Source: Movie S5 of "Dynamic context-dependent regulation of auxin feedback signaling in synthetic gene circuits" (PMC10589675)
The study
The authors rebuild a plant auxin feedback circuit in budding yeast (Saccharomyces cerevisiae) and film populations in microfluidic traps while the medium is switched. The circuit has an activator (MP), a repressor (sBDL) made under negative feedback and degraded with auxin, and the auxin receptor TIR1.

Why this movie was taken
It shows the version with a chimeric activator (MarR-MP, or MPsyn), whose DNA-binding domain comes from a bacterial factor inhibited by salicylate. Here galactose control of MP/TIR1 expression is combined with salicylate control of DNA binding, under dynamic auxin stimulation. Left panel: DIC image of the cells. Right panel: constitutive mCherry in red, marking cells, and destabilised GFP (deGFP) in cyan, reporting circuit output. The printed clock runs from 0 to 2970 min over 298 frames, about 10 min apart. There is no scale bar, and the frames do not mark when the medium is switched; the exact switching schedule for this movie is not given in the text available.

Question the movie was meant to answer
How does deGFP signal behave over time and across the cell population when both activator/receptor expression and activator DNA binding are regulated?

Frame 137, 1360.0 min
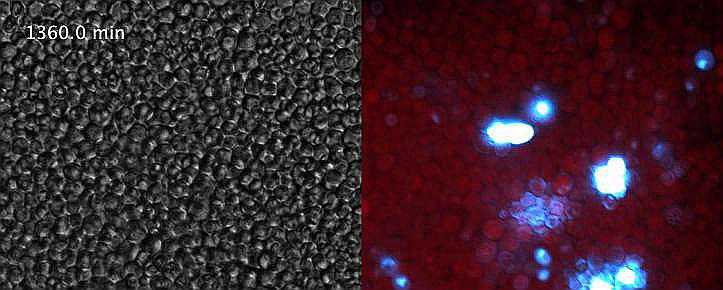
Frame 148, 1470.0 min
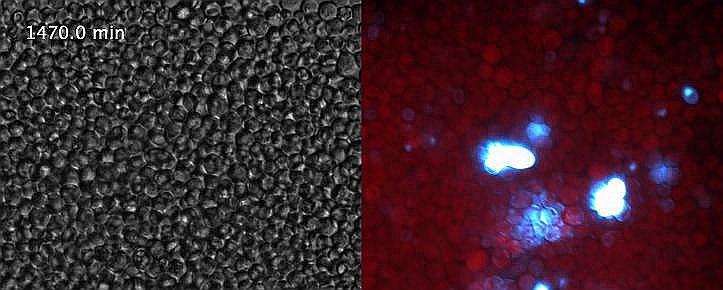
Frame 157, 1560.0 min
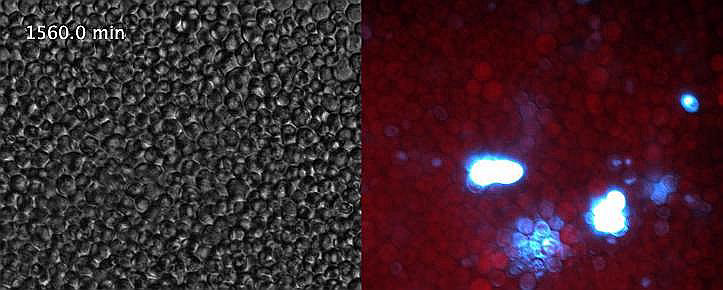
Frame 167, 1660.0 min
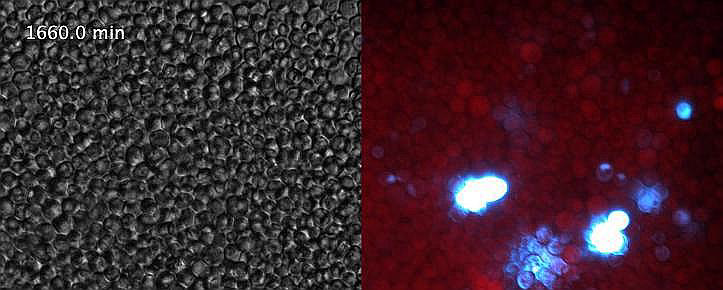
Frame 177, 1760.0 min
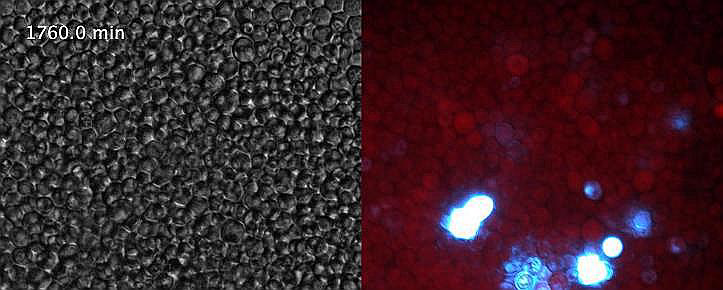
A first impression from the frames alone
The shared rhythm fades in the same window in which the sheet flows out most slowly. Seen (notes): the rhythm is hard to detect at about 1400-1750 min, and outflow is slowest at about 1550-1700 min. The notes record these separately, but they overlap. Inference: one medium change could have weakened circuit drive and slowed growth together. Salicylate is a candidate because it is meant to release MarR-MP from DNA and, as a weak acid, can slow yeast; a sugar change is another. The large saturated cells stay bright throughout. If salicylate was present, those cells had escaped DNA-binding control or were clearing deGFP abnormally. The overlap may also be chance.

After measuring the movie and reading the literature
One reporter pulse vanishes as cell growth slows
In one film of a dense yeast sheet whose fluorescent reporter pulses about every 134 minutes, 1 of 21 pulses goes missing from the field average just when the sheet moves and spreads most slowly, and the rhythm then returns on its old beat; this happened once, and a passing upset in the chip is likelier than a property of the gene circuit, though the cause was not tested.

The cause could not be tested, because no medium, temperature or pressure log is available, and the event was seen once. What follows is the overlap and how far it holds.

A yeast sheet grows and pushes cells down the trap while its dim majority glows every 135 min. Reporter peaks come every 120-160 min up to 1530 min, none appears near 1645, and the next is at 1790. Of 21 beats, the one at 1640 min is the smallest and falls in the slowest stretch. Following the moving cells removes export of bright colonies, and the pulse still falls to noise in the dim and middle classes. The fade starts after 1530, not 1400 as first written.

Downward speed fell from 2.0 to about 1.36 px per frame, the slowest of fourteen windows. Frame-to-frame DIC similarity rose and fell at about 1500 and 1720 min, with a small DIC focus and brightness change.

Several measurements limit this. Eight of 25 regions keep a pulse at the lost beat, and one column of the sheet hardly slows. Divergence, the growth proxy, starts to fall near 1400 and recovers only slightly. Two beats stay weak after speed recovers. S1 and S4 also have slow spells, as deep or deeper, but no strong 134 min rhythm in which to look for a lost beat.

Later pulses return near the old beat, so an outside clock probably continued. The paper's Fig. 2G flattens at 18-21 h and then resumes. Its peaks align with the movie at a 495 min offset (RMS 7 min against 32; correlation 0.81 against 0.67). Two cruder comparisons do not single out that offset, and n=22 may include regions of this same trap, so a chip-wide event is inferred, not shown. Text and SI do not comment.

The likeliest account is a passing disturbance of the chip (about 50%) or a missed medium switch (20%). Growth feedback on the circuit is possible (12%): pulse size follows speed even without the lost beat (Spearman 0.46, p 0.043), but beats are not independent. Salicylate as the brake is unlikely at 250 uM, since 3 mM slowed yeast only briefly elsewhere. Escape of bright cells cannot be tested, as they are clipped. The use of this finding is as a caution: the flat stretch of Fig. 2G should not be read as circuit behaviour without a growth trace and the switching log.

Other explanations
1. Missed, stuck or partial medium switch for one cycle, the first reader's general idea. FOR: one whole beat lost, old phase kept; media differ in SA, IAA and sugar. AGAINST: the printed bar alternates regularly there, but its ~2.0 h cycle does not match the 2.24 h reporter cycle, so it may be nominal. 0.2.
2. Growth feedback: slower growth or expression capacity itself suppressed the pulse, without a shared medium change. FOR: over 21 beats size follows speed, Spearman 0.53 (p 0.013), and 0.46 (p 0.043) without the lost beat; nine-window r 0.79, 0.65 without the event. AGAINST: beats are autocorrelated and both drift; beats stay weak at 1780-1910 after speed recovers. 0.12.
3. Local jam or packing change in this trap, with the lost beat partly coincidental. FOR: slowing uneven across columns. AGAINST: DIC timing and Fig. 2G match. 0.07.
4. Intrinsic phase slip under 2 h forcing. FOR: printed bar 2.0 h vs 2.24 h. AGAINST: phase kept. 0.05.
5. Salicylate as the growth brake. AGAINST: 250 uM in routine M1; 3 mM gave only transient modest slowing in PMC6035838; but SA was never varied alone here. 0.03.
6. Focus, export of bright cells or repeated frames. AGAINST: mCherry sharpness steady in the window, flow-following, no repeats. A DIC focus shift is real. 0.03.
Bright-cell escape: not testable, those cells are clipped at display white.

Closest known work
Nearest opened: PMC10589675 (source): Fig. 2G plots the weakened beat without comment. What is left as new is only its coincidence with slower flow, lower divergence and the DIC change, in 1 event of 1 movie.
PMC8242030 (same lab, passages opened): SA/IAA-forced synchrony of yeast communities; the passages read report no lost beat with a growth dip.
PMC6035838 (passages opened): 3 mM salicylate, transient modest slowing; different dose, no circuit.
PMC12880545 (passages opened): degradation-tagged reporter dynamics depend on growth phase; bacterial batch culture, not forced yeast.
PMC10853785 (passages opened): growth feedback collapses bistable circuits, through faster growth.
PMC12140628 (abstract only): growth-feedback failures of adaptive circuits.
PMC10893968 (could not be opened; title only).

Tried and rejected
Repeated frames (none). Export of bright cells (flow-following). Fluorescence defocus (mCherry sharpness steady in the window, falls only after 1800 min). My own earlier wording that the slowing was uniform over the field and the lost beat run-wide: withdrawn, because columns differ from 0.3 to 1.0, 8 of 25 regions keep a pulse, and n=22 may not be separate traps. Reading the switching schedule from DIC: power near 134 min in speed and DIC correlation is only 3.9 and 2.3 times the median band, too weak. Matching 25-region normalised means to Fig. 2G: inconclusive. Not possible here: switching log, salicylate-only step, growth in other traps, unsaturated bright-cell values.

